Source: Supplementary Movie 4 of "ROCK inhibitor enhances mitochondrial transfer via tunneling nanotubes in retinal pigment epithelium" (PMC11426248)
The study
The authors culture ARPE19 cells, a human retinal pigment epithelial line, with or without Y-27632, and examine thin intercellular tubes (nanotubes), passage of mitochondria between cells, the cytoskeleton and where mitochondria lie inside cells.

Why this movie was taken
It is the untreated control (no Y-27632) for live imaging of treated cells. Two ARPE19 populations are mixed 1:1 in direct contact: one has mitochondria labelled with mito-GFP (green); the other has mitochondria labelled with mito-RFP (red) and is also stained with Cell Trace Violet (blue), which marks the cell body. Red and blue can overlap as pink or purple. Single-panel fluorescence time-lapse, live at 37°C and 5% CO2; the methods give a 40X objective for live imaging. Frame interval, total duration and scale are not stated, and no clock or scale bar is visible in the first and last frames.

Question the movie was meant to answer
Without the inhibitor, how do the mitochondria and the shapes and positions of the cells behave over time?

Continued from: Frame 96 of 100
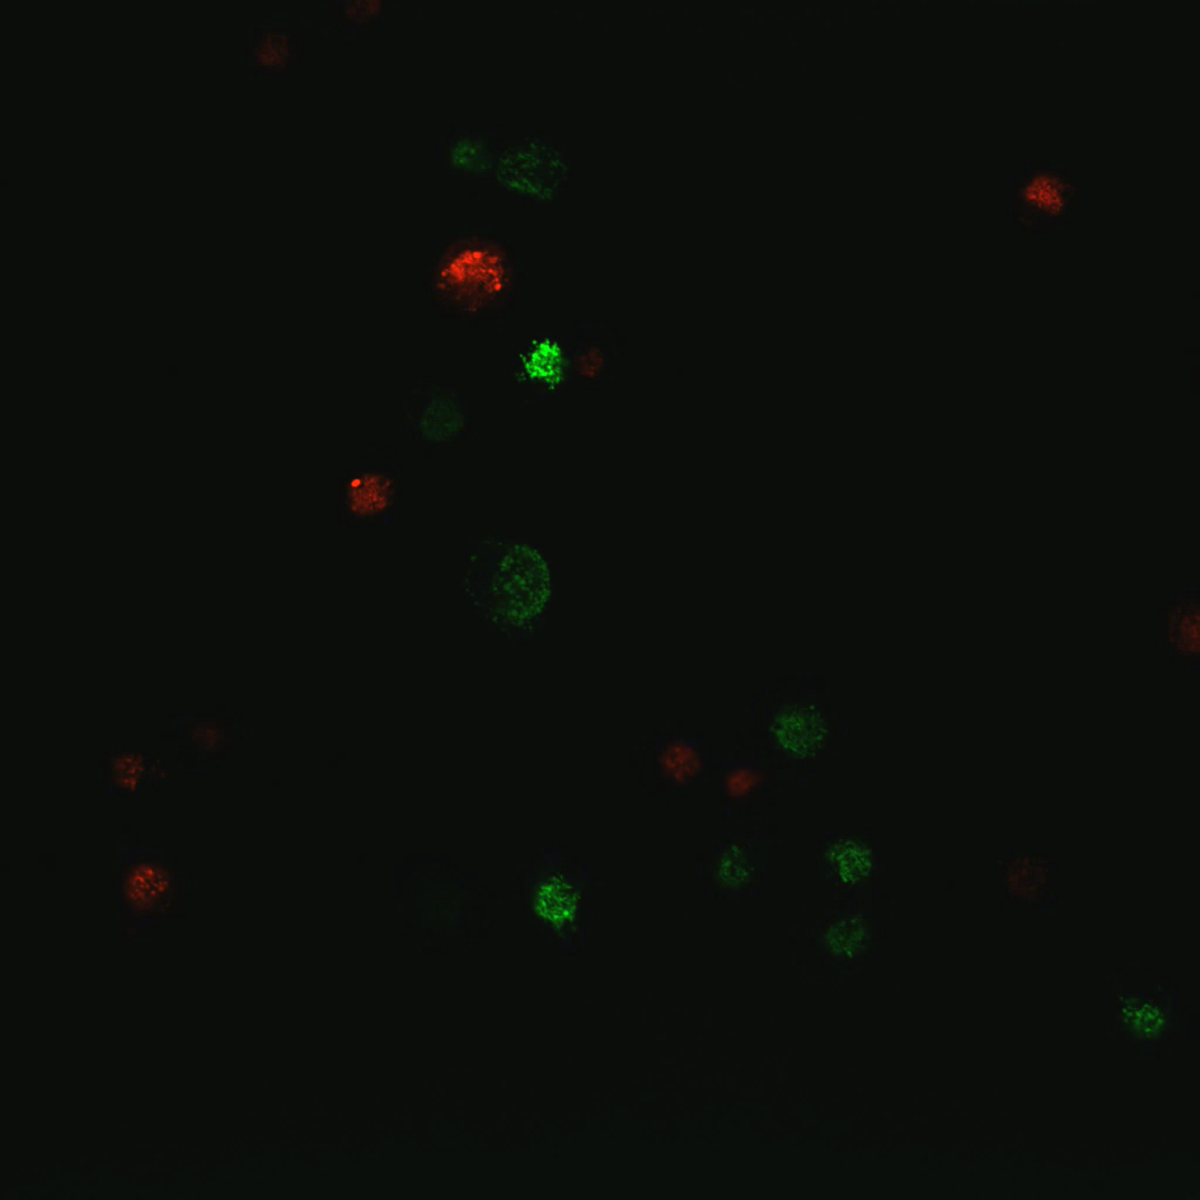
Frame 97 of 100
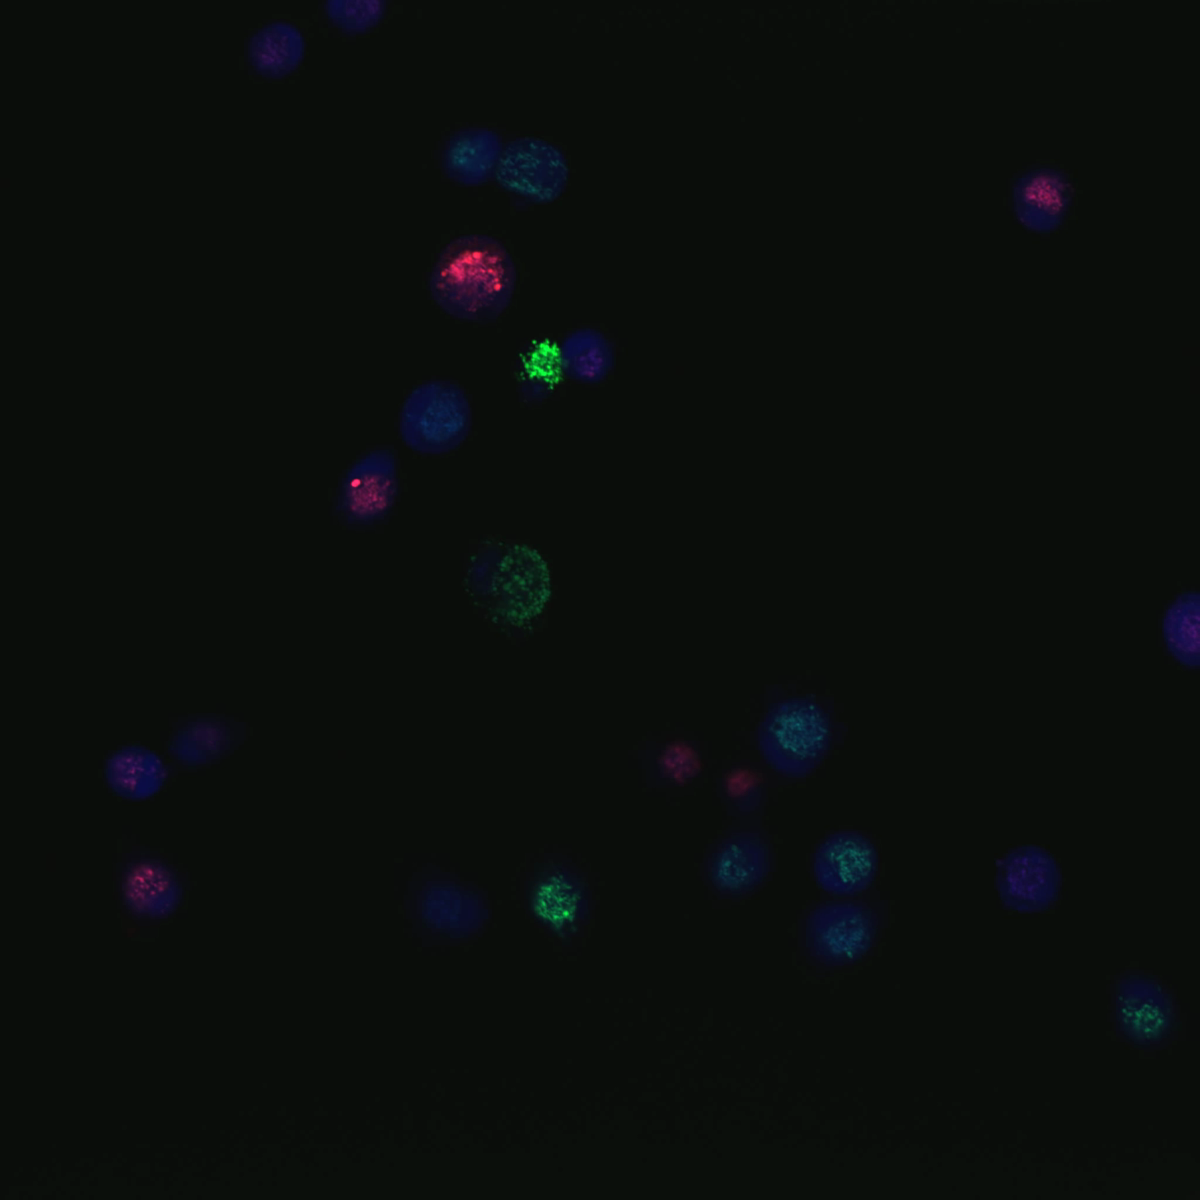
The cells stay rounded, separate and in place, with their mitochondria in the same patches. Cell Trace Violet returns to all of them at about the strength it had before the gap, so the fourth loss was another one-frame gap in the channel.

The restored dye adds a separate check on the key contact. The mito-RFP neighbour is filled with violet right up to the brightest mito-GFP cell, which shows only a faint patch below its mitochondria. The dye binds cell proteins, and many soluble ones would probably even out through a wide cytoplasmic opening, so the persistent difference argues against fusion or a broad bridge. A thin nanotube could still escape notice.

The smaller of the two hazy mito-RFP cells has a faint violet area beside its mitochondria, where a clear dyed region stood at the start. It is therefore a dyed cell with off-centre mitochondria, dimmed by bleaching and by lying out of focus, rather than a fragment.

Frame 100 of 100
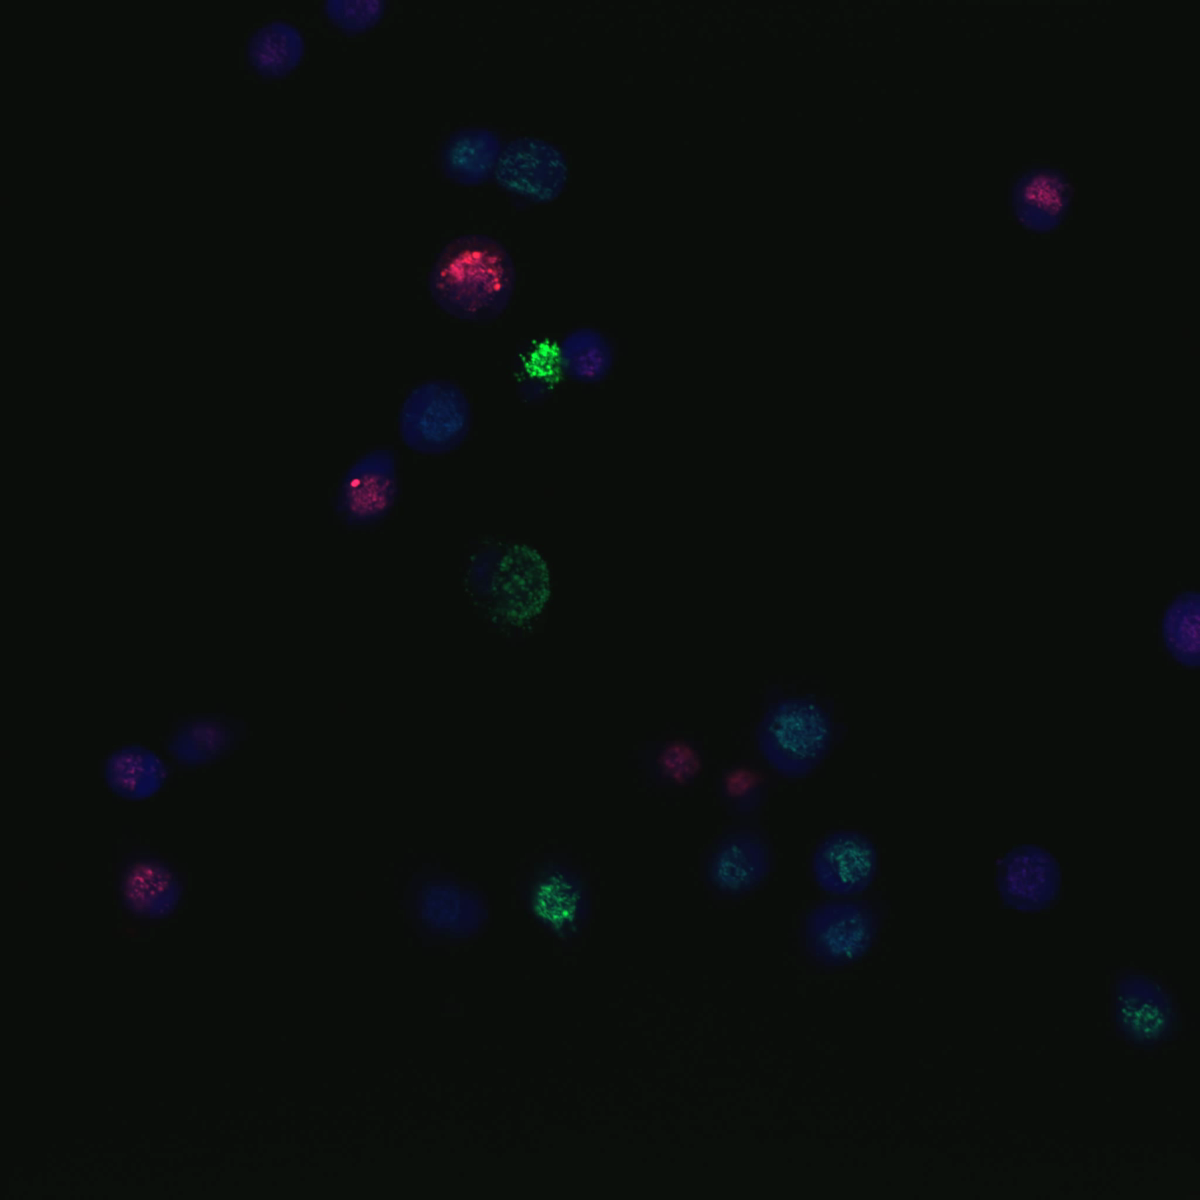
The cells end the movie rounded, separate and almost still. None spreads, extends a process or changes neighbours over this last interval, and the dots in the brightest mito-GFP cell only jitter within their cluster. The mito-RFP neighbour touching it still shows no detectable mito-GFP inside it.

Across the whole recording, several of these untreated cells have rounded, the brightest mito-GFP cell has slid a short way along its neighbour and then stopped, a dark, probably vacuolar space has opened in one mito-RFP cell, and mitochondria have made small local moves without leaving their cells. Active ROCK and myosin II could sustain the rounded state by keeping the cortex tense and opposing protrusion, but ROCK activity was not measured, and recent plating, weak adhesion or a short recording would look much the same.

The movie therefore provides a baseline of little shape change and no detectable exchange. With essentially one informative contact between the two labels, and labels that have faded (Cell Trace Violet to a little over half its starting strength), it cannot show that transfer is absent without Y-27632, only that it was not common enough to see here.

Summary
ARPE19 cells spread when actin protrusion and adhesion overcome the cortical tension driven by ROCK and myosin II; spreading also opens microtubule tracks for mitochondria. These cells never visibly reach that state. At frame 1 they are sparse and round or short-oval, with mitochondria in compact, often off-centre patches. By frame 7 three cells lose their ragged margins, and by frame 20 another at the left does too. They stay smooth when focus recovers, so this rounding is real; tense cortex and weak adhesion probably explain it.

From then on the cells stay rounded and keep their neighbours. The main movement is the brightest mito-GFP cell, which slides along its stationary mito-RFP neighbour between about frames 10 and 35, by about a quarter of that cell's diameter, then stops apart from small slips. A faintly mito-RFP cell near the right edge shifts much less. Mitochondria only regroup locally. A dark, dye-free space opens in the upper-right mito-RFP cell from about frame 28 and widens to about frame 54, probably a vacuole. Many cells dim to about frame 26, recover and dim again as focus drifts, and Cell Trace Violet fades overall to a little over half. It also disappears for single frames (21, 74, 77, 96) in all cells, a channel fault. Elapsed time is unknown because no interval is given.

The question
Without Y-27632, several cells round up, then nearly all hold shape and position, and their mitochondria stay clustered inside their own cells. Frames 1, 22, 91 and 100 show this clearly. No process, visible bridge or transfer appears; the dye-free frames 21, 74, 77 and 96 show the labels still separate, and the touching mito-RFP neighbour contains no mito-GFP beyond spill-over. A faint fringe on the contact line is there from frame 1 and does not advance.

The movie answers the question about behaviour clearly for this field, but says only partly whether transfer occurs. Essentially one contact joins the two labels, dim mitochondria or thin nanotubes could be missed, and the duration is unknown. It cannot attribute the stillness to ROCK, because weak attachment would look similar and the treated companion movie starts with cells already spread. In other work, untreated ARPE19 cells form nanotubes when migrating cells touch and separate [PMC3310865], which these cells do not do.

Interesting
First, the two mito-GFP cells with the clearest dotted mitochondria also carry the least Cell Trace Violet, while most other mito-GFP cells carry plenty. They may be truly undyed, the others having picked up dye, or they may be stressed and leaky. The pattern is clear; the cause is uncertain, with only two cells. Image each population alone, and add a viability dye and a membrane-potential probe.

Second, vacuole-like spaces appear. The one in the upper-right mito-RFP cell grows while fine mitochondria bend around it, and the uppermost cell of the mito-GFP group keeps a round gap from the early frames, with faint bumps on its margin later. Fluid uptake, light stress or poor attachment could cause this. Confidence is moderate, because focus also changes; z-stacks with a lysosome or fluid-uptake marker, and reduced illumination, would help.

Third, bright mito-RFP spots appear or sharpen: one persists in the cell nearest the large mito-GFP cell, and others show at the margin of the large mito-RFP cell from frame 13 on. Clumping, swelling or lysosomal delivery could explain them. Confidence is moderate to low because focus may contribute.

